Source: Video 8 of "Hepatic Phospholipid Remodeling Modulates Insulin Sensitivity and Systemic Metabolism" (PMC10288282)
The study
The authors delete Lpcat3, an enzyme that puts polyunsaturated fatty acids into membrane phosphatidylcholine, in mouse liver (LKO mice), and test what membrane phospholipid composition does to insulin signalling and metabolism.

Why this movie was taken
It belongs to a set comparing control and LKO hepatocytes with or without added liposomes. Primary hepatocytes from chow-fed LKO mice were given liposomes containing the polyunsaturated phospholipid PAPC (16:0/20:4 PC; 100 µM, 15 min), then Cy3-labelled insulin (5 nM), and imaged immediately by TIRF microscopy with a 100x objective. TIRF lights only the cell surface touching the coverslip; single labelled molecules are seen as small spots. The signal, shown in magenta, is taken to be Cy3-insulin. Single panel; printed clock from 0 to 199 s. The scale bar's length is not given.

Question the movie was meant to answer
How does the labelled insulin signal at the surface of these cells behave over the recording?

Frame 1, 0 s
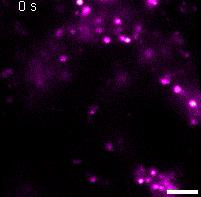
These are hepatocytes lacking Lpcat3, seen only where their lower membrane lies within roughly 100-200 nm of the glass. Without the enzyme, their membrane phosphatidylcholine should be poor in polyunsaturated chains; the PAPC liposomes offer it back ready-made, though the frame cannot show that the cells took it up. Hepatocytes normally bind insulin through the insulin receptor, whose kinase then switches on signalling, and they internalise much of the bound hormone, largely through clathrin-coated pits, for degradation. More flexible polyunsaturated lipids could plausibly change receptor clustering or membrane bending, so the test is how long Cy3-insulin stays at the surface and whether it leaves.

At clock zero the cells already hold labelled ligand, presumably Cy3-insulin, so binding began before recording. It is uneven: compact bright spots, some paired, lie along an arc, and a dense group sits apart from a largely empty area. The brightest spots reach the top of the display range, so brightness cannot count molecules: each could be a single well-lit dye on a receptor close to the glass, or several in a receptor cluster, coated pit or near-membrane endosome. Hazy patches probably report ligand deeper in the cell, and the empty area could be membrane lifted off the glass rather than lacking receptors. One frame cannot separate surface-bound from internalised insulin; movement and disappearance will help.

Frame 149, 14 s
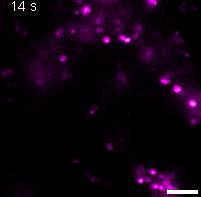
Three bright insulin-bearing sites in these PAPC-treated cells lose most of their signal one after another, while most others persist and barely move. One at the upper edge of the arc goes at about 1 s, another within the arc at 8 s, and an isolated one at 11 s. Each holds nearly constant brightness and then drops in place in less than 1 s, without drifting first, leaving a dim remnant.

A steady plateau ended by one sub-second step is what a single Cy3 dye, or a very small group, gives on bleaching; insulin unbinding would look alike. A vesicle drawing its insulin inward would be expected to dim more progressively as it sinks out of the TIRF field, though a fast departure is not excluded. A site holding many dyes that bleach independently would instead fade in many small steps, so these sites held few dyes or left as a unit. The persistent spots may be anchored receptor clusters, long-lived coated structures or docked endosomes, or simply labels not yet bleached. No clear new spots appear, so fresh binding is not visibly replacing the losses.

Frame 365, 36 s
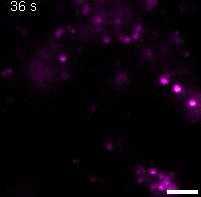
The LKO hepatocytes keep most of their bright insulin-bearing sites until about 27 s, then lose several in quick succession. Before that, only two dimmer sites drop, a small one in the empty area at 16 s and a hazy one on the arc at 22 s. One site in the dense group and one at the lower end of the arc go at 27-28 s. Three more along the arc and top edge drop by 31 s, including one member of a close pair; its partner and another upper site drop together at about 35.5 s. The pair's separate losses show two independent units, not one cluster.

Three neighbouring bright sites farther along the arc hold steady, so a general focus change is unlikely; the bunching may be chance. Each loss again occurs in place and within about 1 s, usually leaving a dim remnant. Several remnants sit slightly to one side of the lost spot, so at least part of that signal is probably neighbouring ligand rather than what is left of the same site. The abruptness fits bleaching of one or a few dyes, or unbinding, more simply than a vesicle sinking gradually. No site visibly travels away, and nothing bright replaces the losses, so internalisation remains possible but unproven.

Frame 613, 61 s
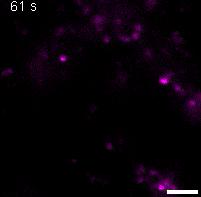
The LKO hepatocytes go on losing insulin-bearing sites one at a time, including two of the three arc neighbours that had held steady. A site in the dense group and one on the near side of the arc drop at 37-38 s; the outermost neighbour goes at 49 s and the middle one at 55 s, while the third stays bright. A faint patch inside the arc halves at 55 s, and a further site in the dense group drops at 61 s. This weakens my view that long-lasting spots form a distinct anchored class: they may simply be sites whose turn has not come.

Both neighbours stay bright, then drop within half a second, which fits one or a few dyes bleaching or unbinding more simply than a vesicle moving gradually inward. The outermost leaves a dim spot within haze, so some "remnants" may be separate, deeper ligand. The large hazy patch near the isolated site has been fading since the start and then roughly halves between about 49 and 56 s, so a block of that deeper label bleaches or moves away. As the haze falls, the isolated site itself brightens by about a fifth, peaking near 60 s; its ligand may have moved slightly nearer the glass, though a change in the dye would look the same. No bright new sites appear.

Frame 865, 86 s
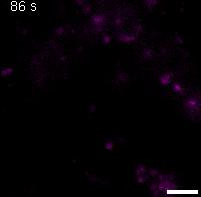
The last of the bright insulin-bearing sites go out, leaving these LKO hepatocytes with a dimmer pool of label that fades smoothly. A bright site in the dense group drops at 64 s, the third arc neighbour at 69 s, the isolated site near the haze at 78 s, and two smaller neighbouring arc sites at 75 and 84 s, each within about 1 s. This further weakens the idea of a separate anchored class among the bright sites.

The isolated site leaves almost nothing, so its earlier brightening was followed by complete loss of one unit rather than a slow retreat from the membrane. The arc neighbour drops to a dim patch that then holds for about 17 s. That patch includes a side lobe already present before the drop, so at least part of it is neighbouring ligand rather than a half-emptied site. The dim pool may be insulin in endosomes slightly above the membrane, where weaker illumination also slows bleaching. Each abrupt loss fits bleaching of one or a few dyes most simply, with unbinding or a fast inward departure still possible, and no bright sites replace them.

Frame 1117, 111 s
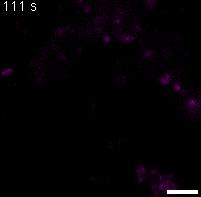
The LKO hepatocytes now lose insulin-bearing sites more slowly: only two drop clearly, at 99 and 102 s. The small isolated site below the empty area holds most of its brightness until 102 s, then vanishes in place with essentially no remnant. Such an all-or-none loss is what one or very few Cy3 dyes would give on bleaching, though unbinding or a small vesicle leaving the illuminated layer quickly would look the same. The compact centre of an upper arc site goes at 99 s, exposing broad haze that was probably separate, deeper ligand.

The three patches along the far arc, the outlying paired spot and the dense group stay in place, dimming only modestly. Fewer losses as fewer sites remain fits independent, random disappearance, but a slower, endosome-like pool could also contribute. No bright new sites appear, so there is still no visible sign of fresh binding or recycling.

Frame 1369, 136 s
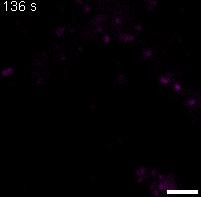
The LKO hepatocytes keep nearly all their remaining insulin-bearing sites, and the clearest change is within two of the three far-arc patches. The innermost patch loses its side lobe at about 134 s. About 2 s later the outermost, which had held a broad halo around a compact core, loses most of the halo in roughly 1 s while the core stays. The compact site between them is steady, which argues against a focus change, and the two losses fall at separate moments, so they look independent.

The halo going without its core supports the earlier suggestion that haze and spot are separate pools of ligand. Because the halo goes mostly in one step, it probably came from one or a few labels lying above the focal plane, perhaps in a compartment slightly inside the membrane, that bleached or moved deeper together; the core lies nearer the surface. A very faint patch inside the arc neither grows nor brightens convincingly, so fresh binding or recycling remains undetected. Overall, loss from fixed places continues, and internalisation is still not separable from bleaching.

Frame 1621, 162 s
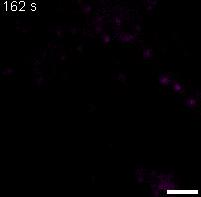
The LKO hepatocytes lose three more insulin-bearing sites, each at a different moment and place. The outlying paired spot, which had kept most of its brightness since early in the recording, loses one of its two lobes at 143 s and the other at 149 s, each within half a second, and leaves a faint remnant. The two steps lie at different positions, so these are two neighbouring units lost in turn, as separate dyes bleaching would give, not a single vesicle leaving whole or sinking slowly. One lobe of the dense group behaves differently: it fades over about 10 s from 134 s, then drops at 145 s while the group's main body remains. That slower dimming could be ligand moving inward or several dyes bleaching. A hazy site on the near side of the arc holds until about 154 s and is almost gone by 157 s.

The three far-arc patches dim only slightly and stay in place, so these losses are local, not a focus change. They may be retained receptor clusters or near-membrane endosomes holding enough label to outlast the others. No bright new sites appear, and bleaching still cannot be separated from internalisation.

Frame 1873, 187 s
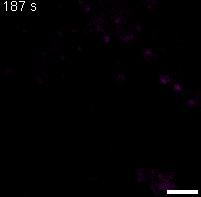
The LKO hepatocytes lose no insulin-bearing site outright over these 25 s; what remains at their lower surface fades slowly in place. The two inner far-arc patches, the upper arc sites and the dense group all persist. The outermost far-arc patch, whose core survived the loss of its halo at about 136 s, is the clearest to weaken and is dimmest at 187 s, but that last drop is close to the flicker between moments and may not be lasting.

Gradual fading without a sudden drop suggests these sites hold several dyes that bleach independently, unlike the early spots that went out at once. Such a store could be insulin in near-membrane endosomes or clustered receptors; if these sites are internalising, none visibly leaves the illuminated layer here. The faint patch inside the arc only flickers, so there is still no sign of fresh binding or recycling.

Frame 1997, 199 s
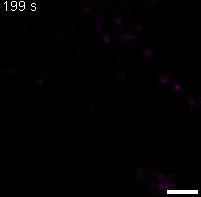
The LKO hepatocytes lose no insulin-bearing site in the last 12 s. The remaining pool stays in place at their lower surface: the three far-arc patches, the upper arc sites and the dense group all persist. The outermost patch stays faint but visible, so its weakening at 187 s was not the start of an abrupt loss. One faint site apart from the near end of the arc looks sharper at 199 s, but it flickers in this way throughout, so it is not evidence of fresh binding or recycling.

Over the whole recording, bright sites hold their brightness and then go out locally, nearly all in about 1 s or less, leaving a dimmer, smoothly fading pool, with no clear replacement or travel. Such one-step losses are most simply Cy3 bleaching at sites with one or a few dyes, with unbinding or a quick inward departure as alternatives; the smooth fading could be many dyes bleaching or ligand moving gradually deeper. Insulin may well be going inward here, as it does in hepatocytes generally, but this decline does not show it. Any effect of PAPC on uptake needs matched control and untreated LKO cells under the same illumination, and ideally a membrane or endosome marker.

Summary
In hepatocytes generally, insulin binds its receptor, signals, and is largely internalised for degradation. These are PAPC-treated LKO hepatocytes carrying Cy3-insulin; the paper's other seven movies carry captions 1 to 7, including the transferrin control as Video 4, so this file is Video 8. At 0 s the cells already hold ligand at compact bright sites, hazier patches and a dense group on their lower surface. Bright sites then go out one by one in place, nearly all in about 1 s or less after a fairly steady plateau: three by 11 s, a run between 27 and 38 s, and the rest by 84 s. Two more go at 99 and 102 s. One patch loses its halo but keeps its core at 136 s, and three further sites are lost or weaken between 143 and 157 s. From 162 to 199 s no site is lost outright, and a dim pool fades smoothly. Scattered timing, steady neighbours and absence of drift argue against a focus change. The one-step losses fit Cy3 bleaching best, with unbinding or fast inward movement possible.

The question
The movie answers the descriptive question clearly but not the mechanism. The displayed insulin signal at the cell surface falls to about half by 36 s, a fifth by 86 s and about 6% by 199 s, the last value being a low estimate because faint signal falls below the display's black level. Loss is local and mostly abrupt, without visible travel, while the far-arc patches, some upper-arc sites and part of the dense group persist to 199 s. It does not show whether the ligand was internalised. Similar sub-second drops occur in untreated LKO cells with insulin and in control cells with labelled transferrin, so they are specific neither to PAPC nor to insulin. A control insulin movie keeps about half its signal, but one field per condition, with unknown illumination and display settings, cannot show whether PAPC or Lpcat3 changed uptake.

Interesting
1. Ligand sites stay nearly fixed for up to 199 s. They may be anchored receptor clusters, clathrin structures or docked endosomes; on the attached surface of fibroblasts, coated pits last about 1 min and flat clathrin plaques 4-5 min (PMC2731173). I am confident of the immobility, but not of the cause. Two-colour TIRF with clathrin light chain, insulin receptor and Rab5 would distinguish them.

2. Most bright sites end in one step, and the outermost far-arc patch loses its halo at 136 s almost as abruptly while keeping its core. This suggests one or a few dyes per unit, some lying above the focal plane. I am fairly confident of the one-step losses, less so of the depth. Repeating at several laser powers would show whether lifetimes track illumination, as bleaching would, and an acid wash would test which ligand is on the surface.

3. No lasting bright site appears, although control cells given insulin, with or without PAPC, have sites that brighten over tens of seconds. The nearest case here is the isolated site by the haze, which brightens by about a fifth near 60 s before vanishing at 78 s. Binding beneath these cells may be slow or limited by access, and the brightening may be ligand nearing the glass; both are weak. Bleaching a region and watching recovery with insulin present, at reduced laser power, would test them.

